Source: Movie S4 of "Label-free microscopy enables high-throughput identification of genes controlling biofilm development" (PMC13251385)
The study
The authors develop a low-magnification brightfield method to follow bacterial biofilms in microtiter plates without stains or washing, and apply it to the human pathogen Streptococcus pneumoniae.

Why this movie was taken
It is part of the basic description of S. pneumoniae growth under the assay conditions. The strain is the clinical isolate SV36 carrying cps*, a spontaneous nonsense mutation in cpsA, so it lacks its polysaccharide capsule. Cells were seeded at low density (about 10^3 cells/mL is the default; not stated for this movie) in Columbia broth and grown statically at 37°C. Single-panel brightfield view of the solid-liquid interface at the well bottom, no dye or fluorescent marker; regions that scatter more light look darker. The paper says local contrast and background intensity are normalised for display, so overall brightness is not a direct measure of growth. Probably a 4x objective (not stated for this movie). One frame every 30 min, clock 0 to 24 h. Scale bar 500 µm.

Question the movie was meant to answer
How does a sparsely seeded population of this strain grow and arrange itself on the surface over a day?

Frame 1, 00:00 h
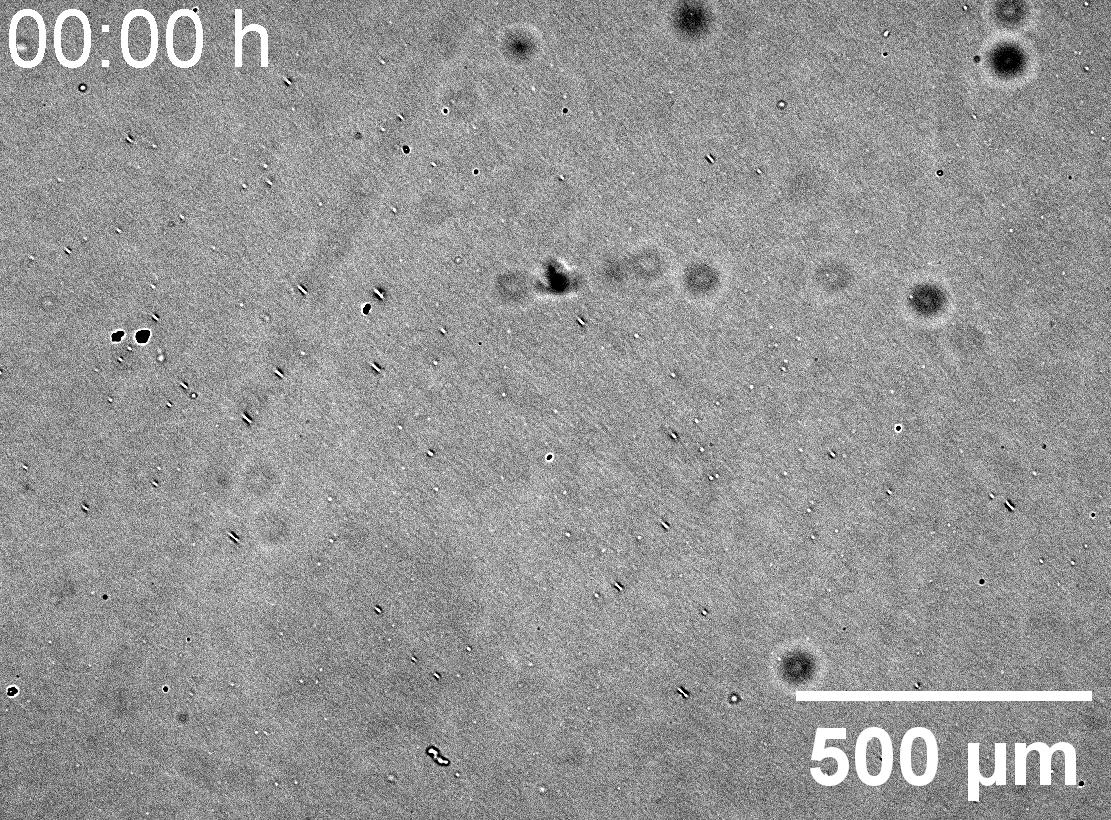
Streptococcus pneumoniae is a non-motile coccus, about 1 µm across, that divides into pairs and chains, so a lone founder that settles on the well floor can spread only by division, by drifting in the broth, or by daughters detaching. This SV36 derivative cannot make its capsule because of the nonsense mutation in cpsA. In other pneumococcal work, losing that charged polysaccharide coat exposes surface adhesins and choline-binding proteins and favours attachment and biofilm formation. The cells ferment sugars to lactic acid, and in stationary phase the autolysin LytA can lyse them, so a closed well may later limit or dismantle what grows. The movie asks whether scattered founders build discrete clonal microcolonies, a continuous lawn, or something that rearranges over the day.

At 0 h the population has built nothing: the floor shows no clusters or textured layer. At the default inoculum I would expect only about ten founders over this area, and each would be barely a pixel wide, so they are essentially invisible here. The far more numerous specks and blurred discs are therefore probably plate marks and particles, and should not be counted as bacteria. Growth must be judged by new structures appearing against them.

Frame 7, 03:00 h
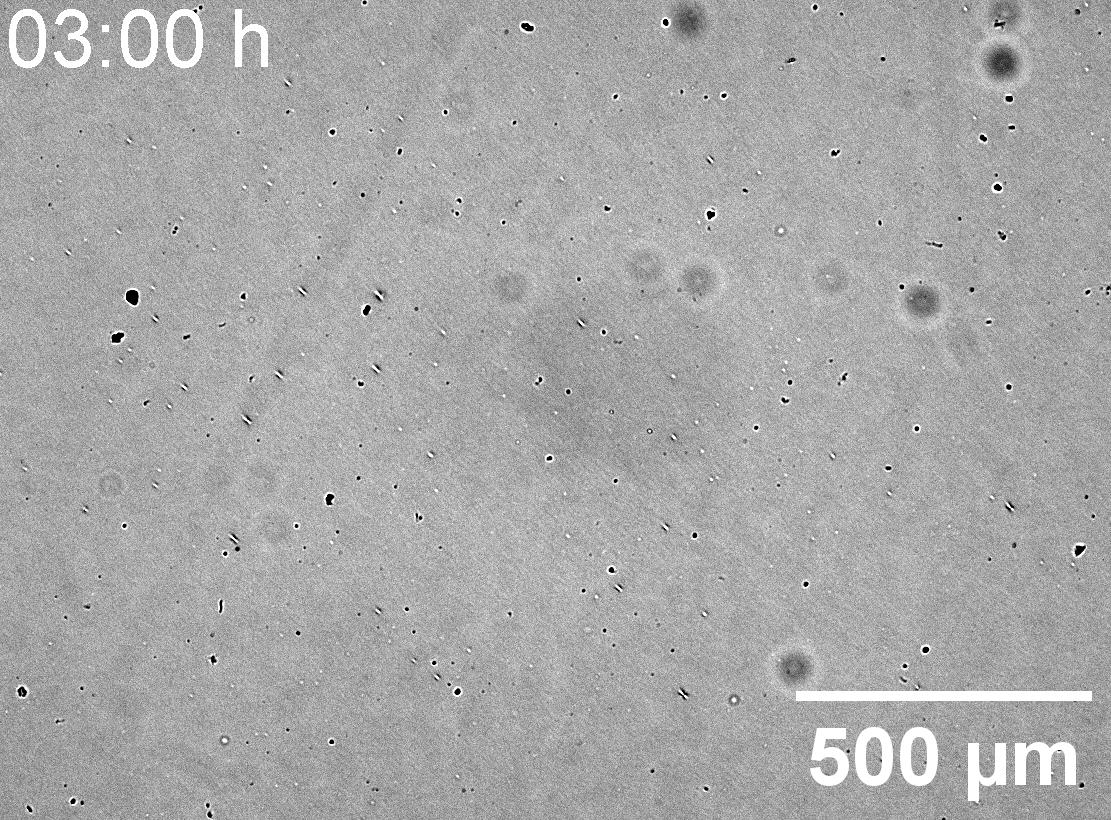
The pneumococci have begun to multiply on the floor: between 0:30 and 2:00 h grains only a few micrometres across settle at scattered sites, and at least six of them then swell where they lie. From 2:00 to 3:00 h these cover roughly two to three times more area, and some resolve from one dot into a pair or knot of grains. Settled debris would not do that, so they are probably small chains or clumps dividing roughly every 40-60 min, with daughters held together by adhesion or incomplete separation.

They are a minority. Dozens of other compact grains also accumulate, mostly appearing within one half-hour step and staying the same size. Those are probably medium particles, though settled bacteria that are not yet dividing would look alike.

The broth is not fully still. From 2:00 h one large body slides about 70 µm away from its neighbour, and from 2:30 another compact body crosses the floor in nearly the same direction at about 4 µm per minute, while plate marks stay fixed. Weak flow near the floor could therefore move clumps that have not yet adhered.

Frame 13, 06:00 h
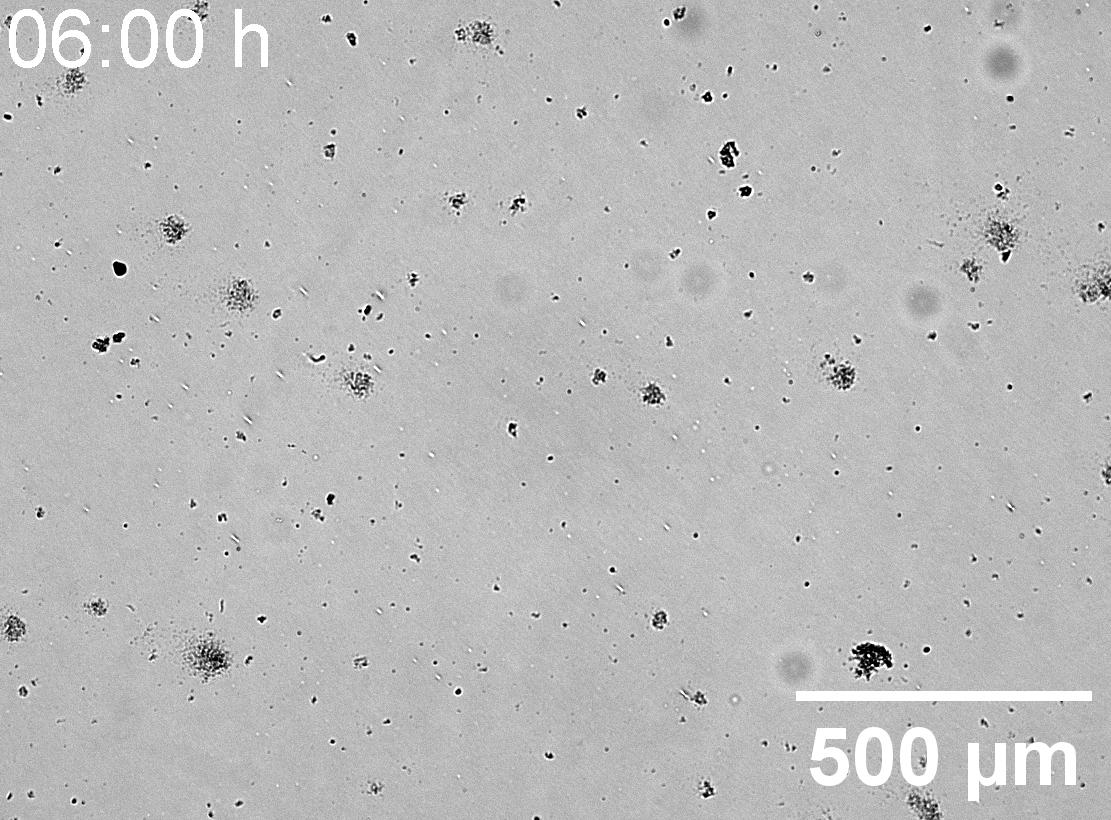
The pneumococci are now building discrete microcolonies, roughly two dozen granular patches mostly about 20-60 µm wide, with bare floor between them. The swelling grains of 3 h account for several. Those followed cover about 12-18 times more area than at 3 h, close to four doublings at about 45 min each, which underestimates division if cells stack or leave. Most other grains present at 3 h still have not grown, and are probably inert.

Other colonies start differently. The densest patch appears as a ready-made clump about 20 µm across by 3:30 and another by 4:30, then both expand where they landed. They arrive similar in size to, or a little smaller than, the colonies already growing in place. This suggests microcolonies of similar age that grew elsewhere or in suspension, so one patch need not equal one founder at that spot.

Flow near the floor continues. The drifting compact body covers about 0.6 mm from 2:30 on, then stops against a colony by 6 h, probably caught by its adhesive margin. Loose grains now surround several colonies; adhesion is probably holding the core while short chains or small clumps detach and resettle nearby, though fresh sedimentation could contribute.

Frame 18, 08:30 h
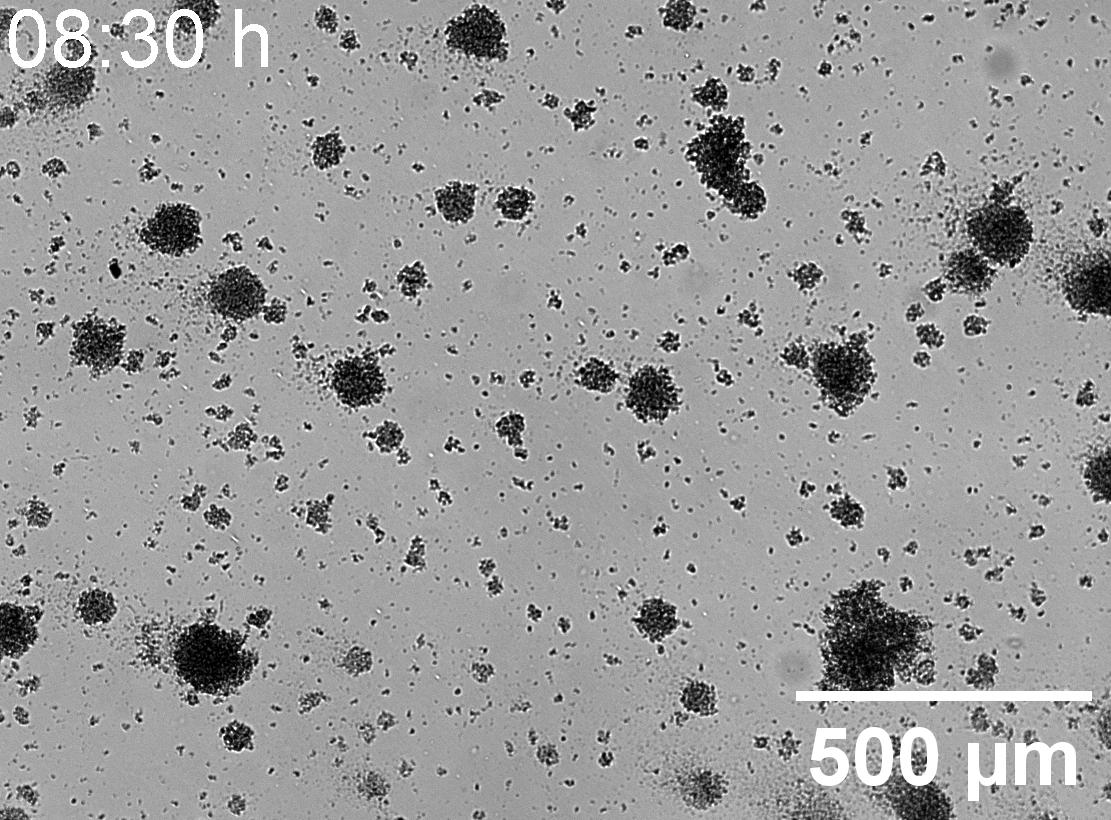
The pneumococci are now in rapid growth, and established microcolonies are expanding in place and probably thickening. One rounded colony widens from about 40 to 90 µm, roughly five times the area, and most others gain six- to ninefold, while their separately visible grains pack into dense cores. Local contrast is normalised, but this loss of resolvable texture fits cells stacking in layers, so area again underestimates division. Adjacent colonies also merge as their margins meet, so a large mass can have several origins.

More than half of the small grains present at 6 h have become clusters, so many were bacterial; one compact body beside growing colonies never enlarges and is probably inert. Recruitment accelerates: a clump arrives on bare floor by 6:30 and then grows there, and the rate at which new grains appear on open floor roughly doubles each hour, probably following a dividing population in the broth.

Loose grains extend from many large colonies predominantly toward one side, broadly the side toward which compact bodies drifted before 6 h. Non-motile daughters would not choose a direction, so weak flow near the floor probably carries shed cells before they resettle. Colonies remain separate across most of the floor, with finer deposits between them.

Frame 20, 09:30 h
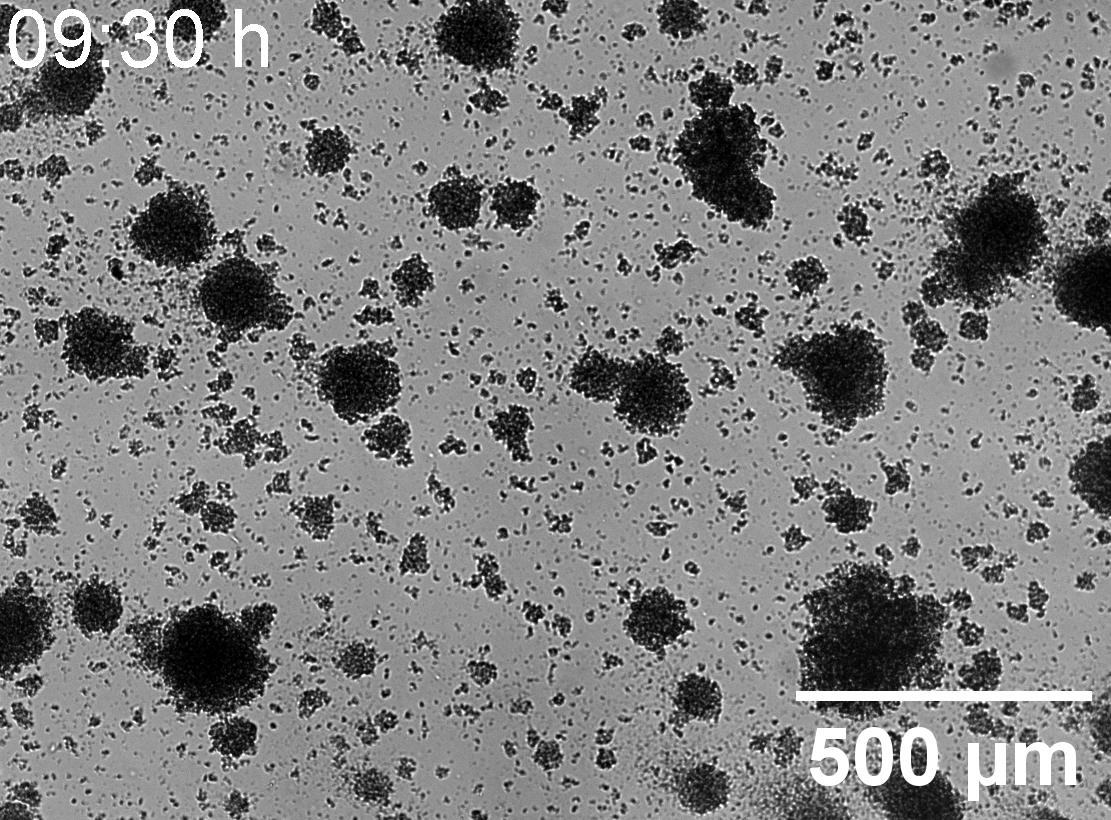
The pneumococci are still dividing fast, and colonies now spread by absorbing neighbours as well as by their own growth. Well-separated colonies hold position while their footprint roughly doubles in the hour: one widens from about 90 to 140 µm, and small clusters enlarge in similar proportion. If they grow as domes whose height keeps pace with width (a guess), that means about 1.5 to 2 doublings, or 30-40 min each, plausible for this species in rich broth. Neither large nor small colonies visibly stall, so acid and nutrient depletion are probably not yet limiting.

Several neighbouring pairs join between 9:00 and 9:30, losing the gap but keeping a lobed outline: the cells adhere where they meet rather than remixing. Margins also swallow the loose grains on their shed side, turning former haloes into dense biofilm. More fine grains now dot the bare floor, probably shed or suspended chains settling and previously invisible cells multiplying, though a slight focus change could exaggerate this. The pattern remains discrete colonies rather than a lawn.

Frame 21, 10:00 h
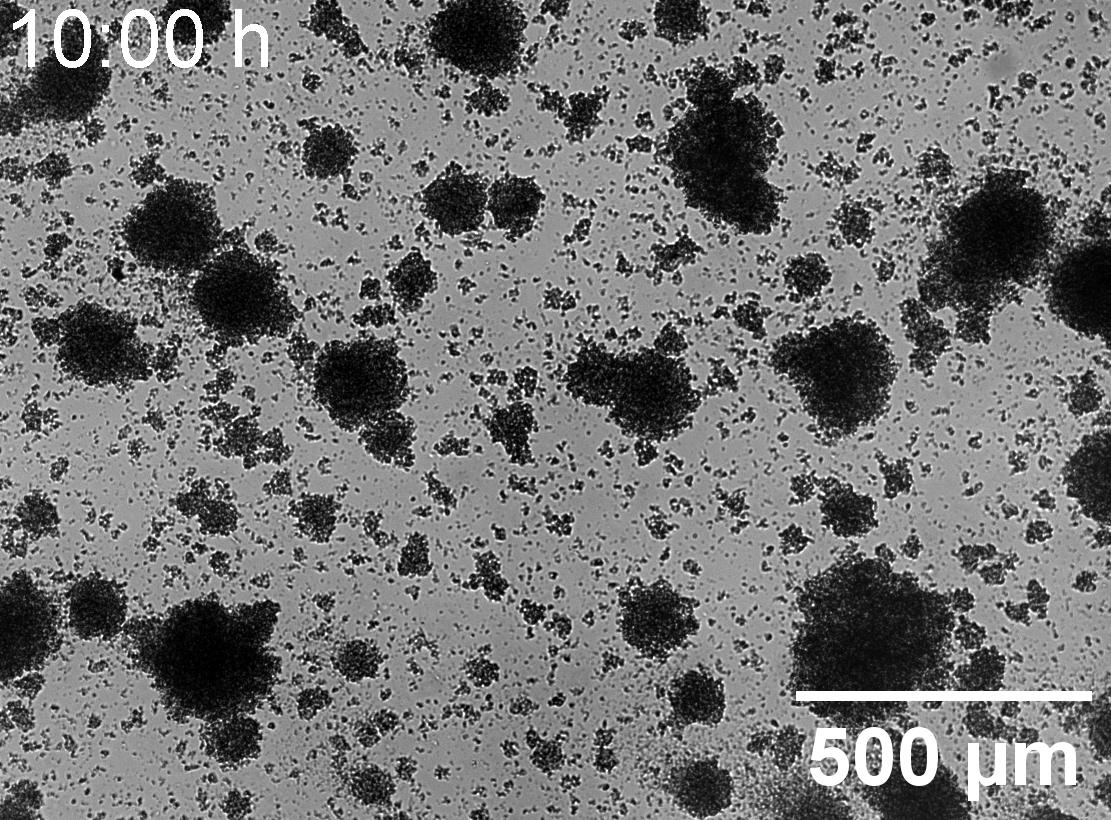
The pneumococci are still dividing, and growth is now closing narrow gaps between colonies. A cluster beside the large shedding colony becomes continuous with its lower margin, and a row of three small clusters fuses into one strip. Their centres barely move, so they join by filling the space between them, not by gliding or being pulled together. Two similar neighbours further away stop just short, a thin bare gap persisting between them.

Colony spread has not slowed. Well-separated colonies typically gain about 45% in footprint in this half hour, much as in each of the previous two; one of the largest gains nearer 30%, but small ones keep pace at about 40-50%. Under the dome guess that still means about 35-40 min per doubling for most, so acid or nutrient limitation is not yet visible, except possibly in the largest mounds, where crowding or upward growth could equally reduce spread.

The large cores lose more of their visible grain, consistent with further layering, while their rims stay granular. Between the colonies, settled and dividing grains now cover about a fifth of the floor, up from about an eighth at 9:30, with no sign of dispersal or collapse.

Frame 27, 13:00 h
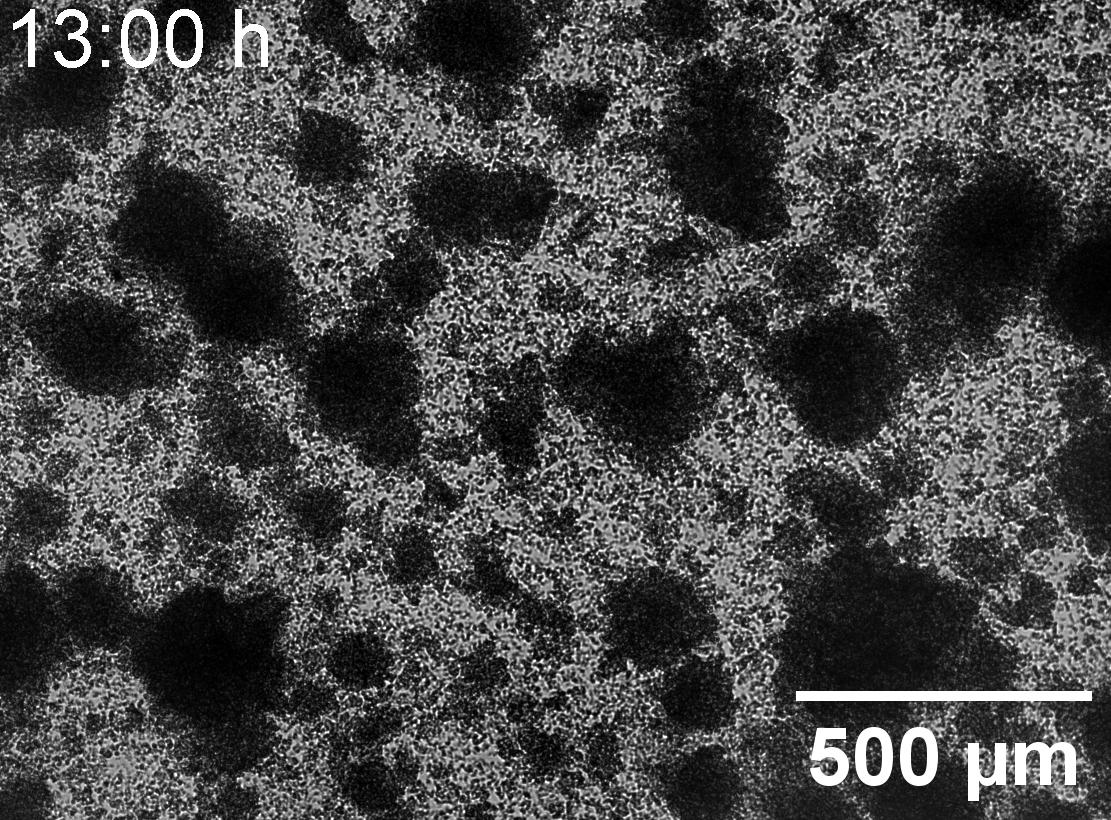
The pneumococci shift from building separate colonies to carpeting the floor between them, while colony spread slows. Fine grains multiply almost everywhere, covering about a fifth of the floor between mounds at 10:00 and a third by 10:30. Filling stays fast until about 11:30 and leaves only small clear gaps by 13:00. Many grains appear on bare ground away from any earlier grain and far from large colonies, so chains and small clumps are probably settling from an increasingly crowded broth, in addition to dividing where they land. The smallest clusters lose their outlines in this carpet, while the large colonies persist as thicker mounds.

Spread keeps its earlier pace until 10:30, then brakes: footprints gain roughly 40% in that first half hour, under 20% in the next, and only a few per cent per half hour by 13:00. One separate colony widens from about 120 to 165 µm by 11:30, then gains little more. The bare gap between the paired neighbours closes by 10:30. The carpet goes on filling for about an hour after the mounds brake, as lagging settlement from the broth would do. Acid, nutrient depletion or crowding may now limit growth, although vertical growth is hidden. Mound margins blur, probably because overlying cells scatter light, so softness alone does not show dispersal. The mounds hold position, with no visible collapse that would suggest widespread autolysis.

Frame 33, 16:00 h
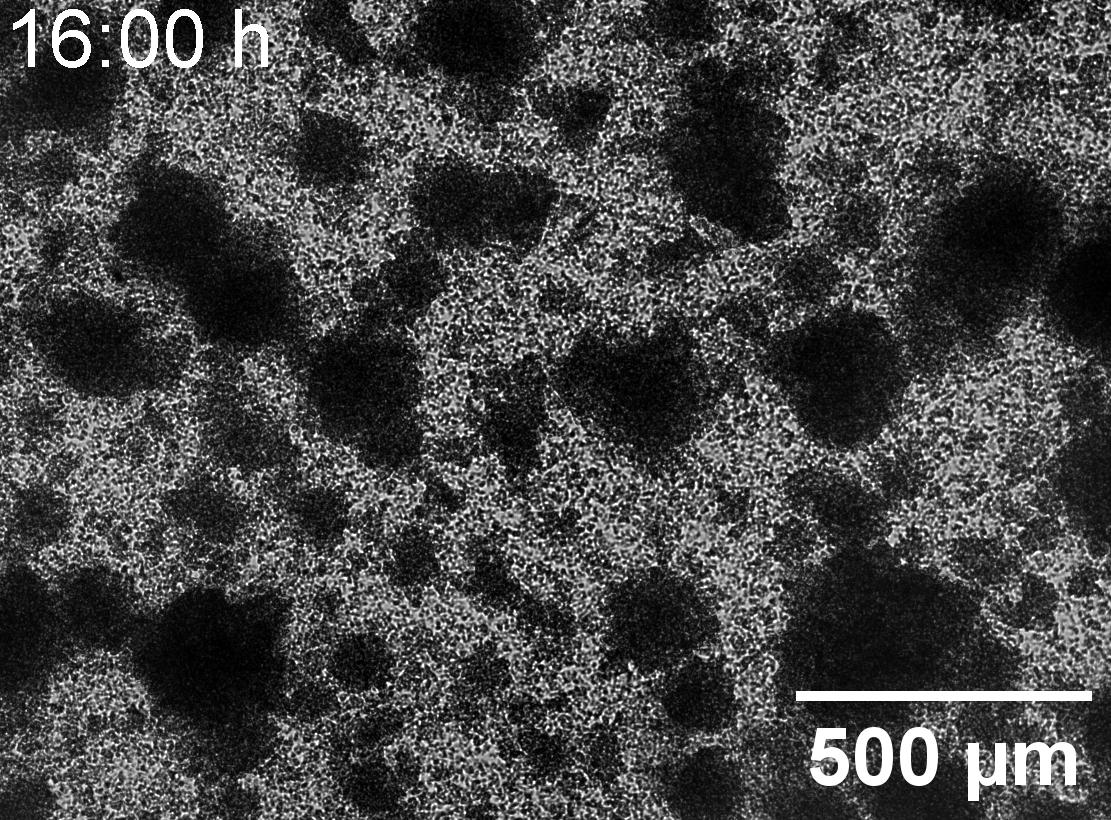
The biofilm has nearly stopped spreading: between 13:00 and 16:00 the mounds keep their positions and outlines, including the lobed edges left by earlier mergers, and no new large clump arrives. Three hours would have allowed several doublings at the earlier pace, so this strengthens the case that the population is entering stationary phase, probably through acidification and nutrient depletion. Crowding alone is less likely, because mounds bordered by only thin carpet also fail to advance. Balanced division and loss, or hidden vertical growth, remain possible.

The carpet still fills in slightly, as fine grains shrink many of the remaining clear gaps and make some small clusters harder to distinguish, but nearly all of this happens before about 14:30. Settling of suspended chains could do this with little further division, and its fading suggests that the supply of new chains from the broth is also running out. Mound cores stay dense and no holes or detachment appear, so adhesion still holds the structure and any LytA lysis is too limited to see; contrast normalisation could, however, hide a slow, uniform loss of cells.

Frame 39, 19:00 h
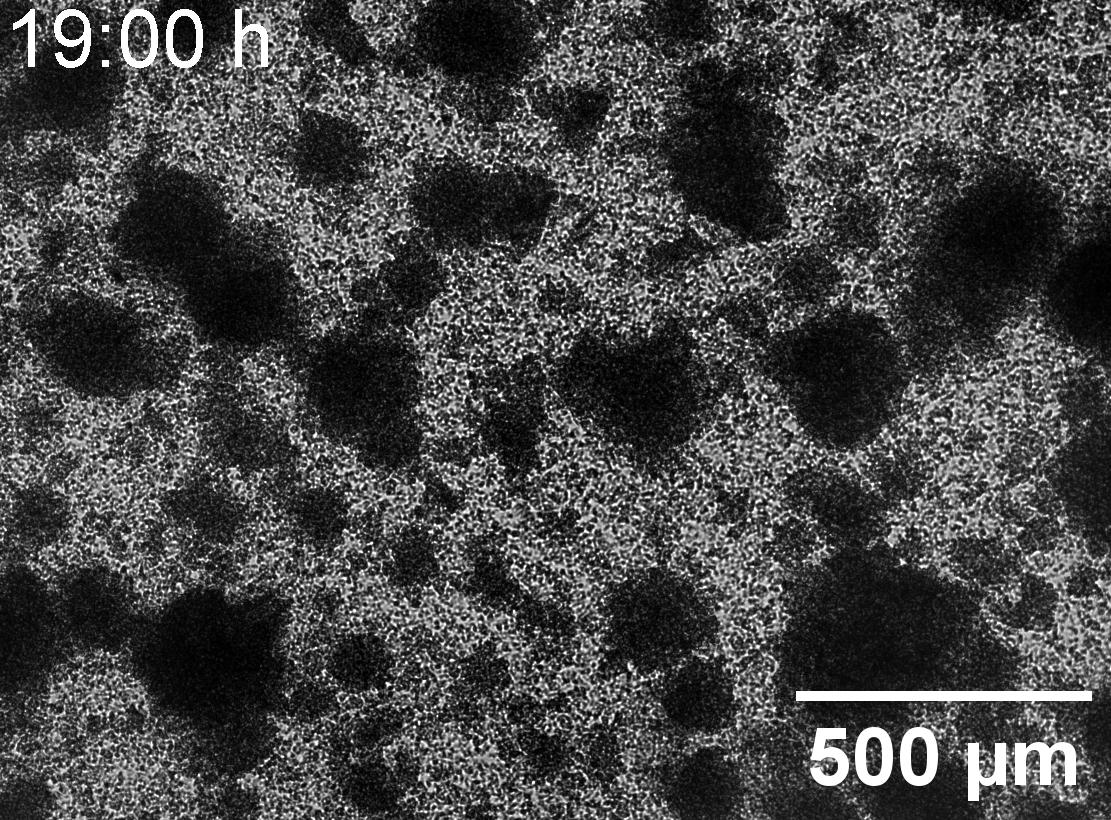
The biofilm is now essentially static. From 16:00 to 19:00 the mounds keep their positions, lobes and footprints, and even the fine pattern of the carpet between them persists, with no new clump or clear further filling of the remaining gaps. Carpet filling, still slow before 16:00, has therefore also nearly stopped, as expected if the suspended chains have mostly settled or stopped multiplying.

This persistence makes balanced division and loss less likely, at least in the carpet, since substantial turnover should rearrange its grains. A population held in stationary phase by acid and nutrient exhaustion remains the best explanation, though neither was measured. Some mound edges look slightly crisper, but the difference is within focus variation, so it is not evidence of compaction or dispersal.

In pneumococcal broth cultures, LytA often causes marked lysis after growth stops. No holes or collapse appear here, but brightfield cannot separate living from dead cells, and lysed cells' DNA could even help bind the remaining structure.

